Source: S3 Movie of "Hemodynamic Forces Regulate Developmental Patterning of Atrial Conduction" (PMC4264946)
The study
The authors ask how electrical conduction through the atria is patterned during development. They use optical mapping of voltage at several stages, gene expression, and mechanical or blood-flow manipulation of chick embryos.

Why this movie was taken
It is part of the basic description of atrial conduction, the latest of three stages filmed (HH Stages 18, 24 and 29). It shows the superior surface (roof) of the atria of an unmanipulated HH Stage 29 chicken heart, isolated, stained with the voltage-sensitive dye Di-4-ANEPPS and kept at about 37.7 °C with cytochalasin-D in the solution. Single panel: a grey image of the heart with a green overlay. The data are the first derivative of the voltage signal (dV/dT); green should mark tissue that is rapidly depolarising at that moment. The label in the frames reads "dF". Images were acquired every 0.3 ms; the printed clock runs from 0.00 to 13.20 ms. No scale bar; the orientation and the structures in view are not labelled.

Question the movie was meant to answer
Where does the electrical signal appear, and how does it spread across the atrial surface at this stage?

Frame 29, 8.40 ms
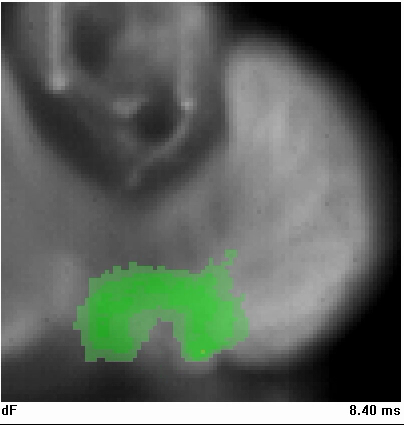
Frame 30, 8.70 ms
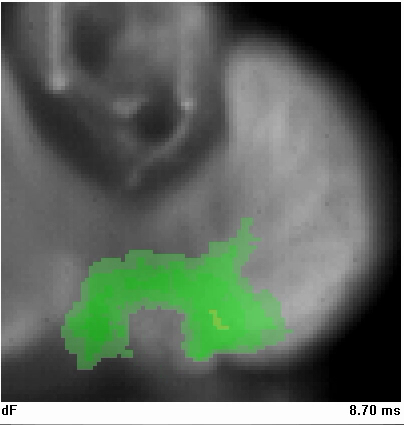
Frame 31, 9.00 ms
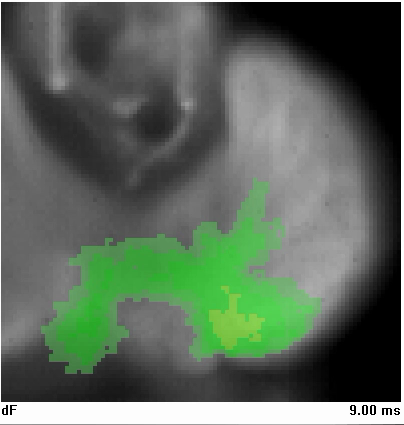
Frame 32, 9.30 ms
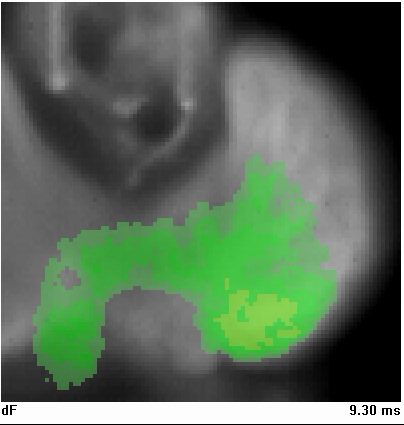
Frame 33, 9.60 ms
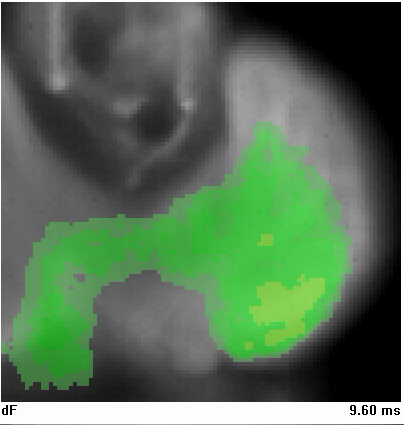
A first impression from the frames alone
The oblique path leads at onset and also finishes first, suggesting a genuinely early tract. Seen: an oblique tongue leads into the lobe at 8.40–9.00 ms and remains the leading tip to about 9.60 ms. From 10.80 to 11.40 ms a silent wedge opens along nearly the same line and climbs toward the free end, while both lobe margins still fire. The same track is therefore early both to start and to end. Inference: a larger optical signal alone should start earlier but end later at a fixed threshold, so the paired lead supports earlier activation. This adds to the brightness argument already in the notes. A well-coupled or aligned bundle, such as a forming pectinate muscle, could carry the beat and feed the walls on both sides. A deeper wave breaking through along this line would also fit.

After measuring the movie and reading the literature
Heartbeat runs early along an atrial muscle ridge
In one beat of one embryonic chick heart, the electrical signal reaches a narrow oblique line in the right atrium about a third of a millisecond before the tissue on both sides and also finishes there first, a pattern the authors already map and attribute to a pectinate muscle bundle.

First, what could not be tested. The movie holds one beat of one heart, and the two companion movies are younger stages. No pacing, cutting or 3D imaging of this heart is available. The timing is therefore measured; its cause is inferred.

The beat starts near the sinoatrial junction, crosses the roof slowly and enters the right atrial lobe along an oblique line. The first reader saw that this line lights up early and goes dark early, and argued that it is truly activated early. The pixels agree. At native camera resolution, onset, peak and end maps share the chevron. Against tissue 8 pixels to each side, the axis leads by about 0.35 ms at onset, 0.32 ms at peak and 0.25-0.32 ms at the end, at 8 of 8 positions for each measure. Away from the track the onset and end values are near zero. These positions are one line in one beat, and the lead is about one frame.

Some measurements are weaker. Closer to the axis, several end leads vanish. Halfway up, the end-time minimum lies several pixels to the right of the onset minimum. Speed along the track is no higher than along lines beside it, and a uniform front fits most of the lobe to about 0.15 ms.

Could lobe shape produce it? Eight uniform-speed simulations, over a flat sheet and three domes, with and without a slow roof, give leads of 0.02-0.11 ms where the data give 0.15-0.43 ms. Curvature may contribute a little but falls short unless the true shape is very different. A strong optical signal would end late, not early. A deep wave surfacing along the line cannot be separated from a thick inward ridge, and Fig 4 shows that such ridges exist at this stage.

Does it repeat? HH18 spreads uniformly on each side of a delay and HH24 looks mostly smooth by eye, but my numeric test does not distinguish HH24, so absence there is not claimed.

The source paper already reports the feature. Its text cites this movie for tracts from near the sinoatrial junction across the roof. Fig 1E plots the same finger, apparently from this recording. Fig 1F and 1G show bundles along it, and a sham HH29 heart in Fig 5C has a similar finger. Velocity there comes from peak dV/dT, which already avoids the threshold worry.

Verdict: real in this beat, reasonably interpreted, already published. The early end is only a useful check.

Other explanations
1. Amplitude/threshold effect alone (about 0.03). For: at the lowest level the onset lead (0.36) exceeds the end lead (0.25), so a few hundredths of a ms may be amplitude; duration is one frame longer on axis than on some flanks. Against: the end is early too and the peak lead, which does not depend on a threshold, is 0.32 ms, 8 of 8 positions.
2. Lobe curvature/foreshortening with a uniform sheet (about 0.06). For: real shape unknown; simulated leads rise with dome height and a slow roof, to 0.11 ms, close to the weakest observed position (0.15 ms). Against: 8 of 8 models give means of 0.03-0.09 ms against 0.31.
3. Deep wave breaking through along the line (about 0.06). For: surface imaging cannot separate it from a thick inward ridge. Against: the tongue is continuous with the roof signal with no isolated patch.
4. Bright-stripe artefact (small): on-axis baseline brightness is between that of the flanks for y=34-58 except slightly above both at y=34 and y=30, so brightness does not explain the lower track but is not excluded as a contributor at the tip.

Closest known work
PMC4264946 (source, opened): same stage, finger and explanation; left as new only the paired early-end argument, which is a check and not a new result. It credits refs 15 and 35 for preferential routes along pectinate muscles; those were not opened. PMC6331446 (passages opened): embryonic mouse ventricle, propagation explained by trabecular geometry; same principle, other chamber and species. PMC6028599 (passages opened): fast conduction as a property of pectinated atrial myocardium; no embryonic chick mapping. PMC13314122 (search result only): mouse Bachmann's bundle.

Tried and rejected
First uniform-speed model used wrong seed pixels and was replaced. The y=42 centre/peak row minimum and margin pixels were discarded as noise. Row-by-row comparison with models was weak near the track base, where the slow-roof model gives an inner-flank lag of 0.11-0.13 ms against 0.17-0.24 observed at y=54-62; the flank test of a check replaces it. Local speed does not discriminate. The numeric scan of S2 was uninformative, and S2 end times are patchy. Five literature searches found no closer independent chick atrial map.

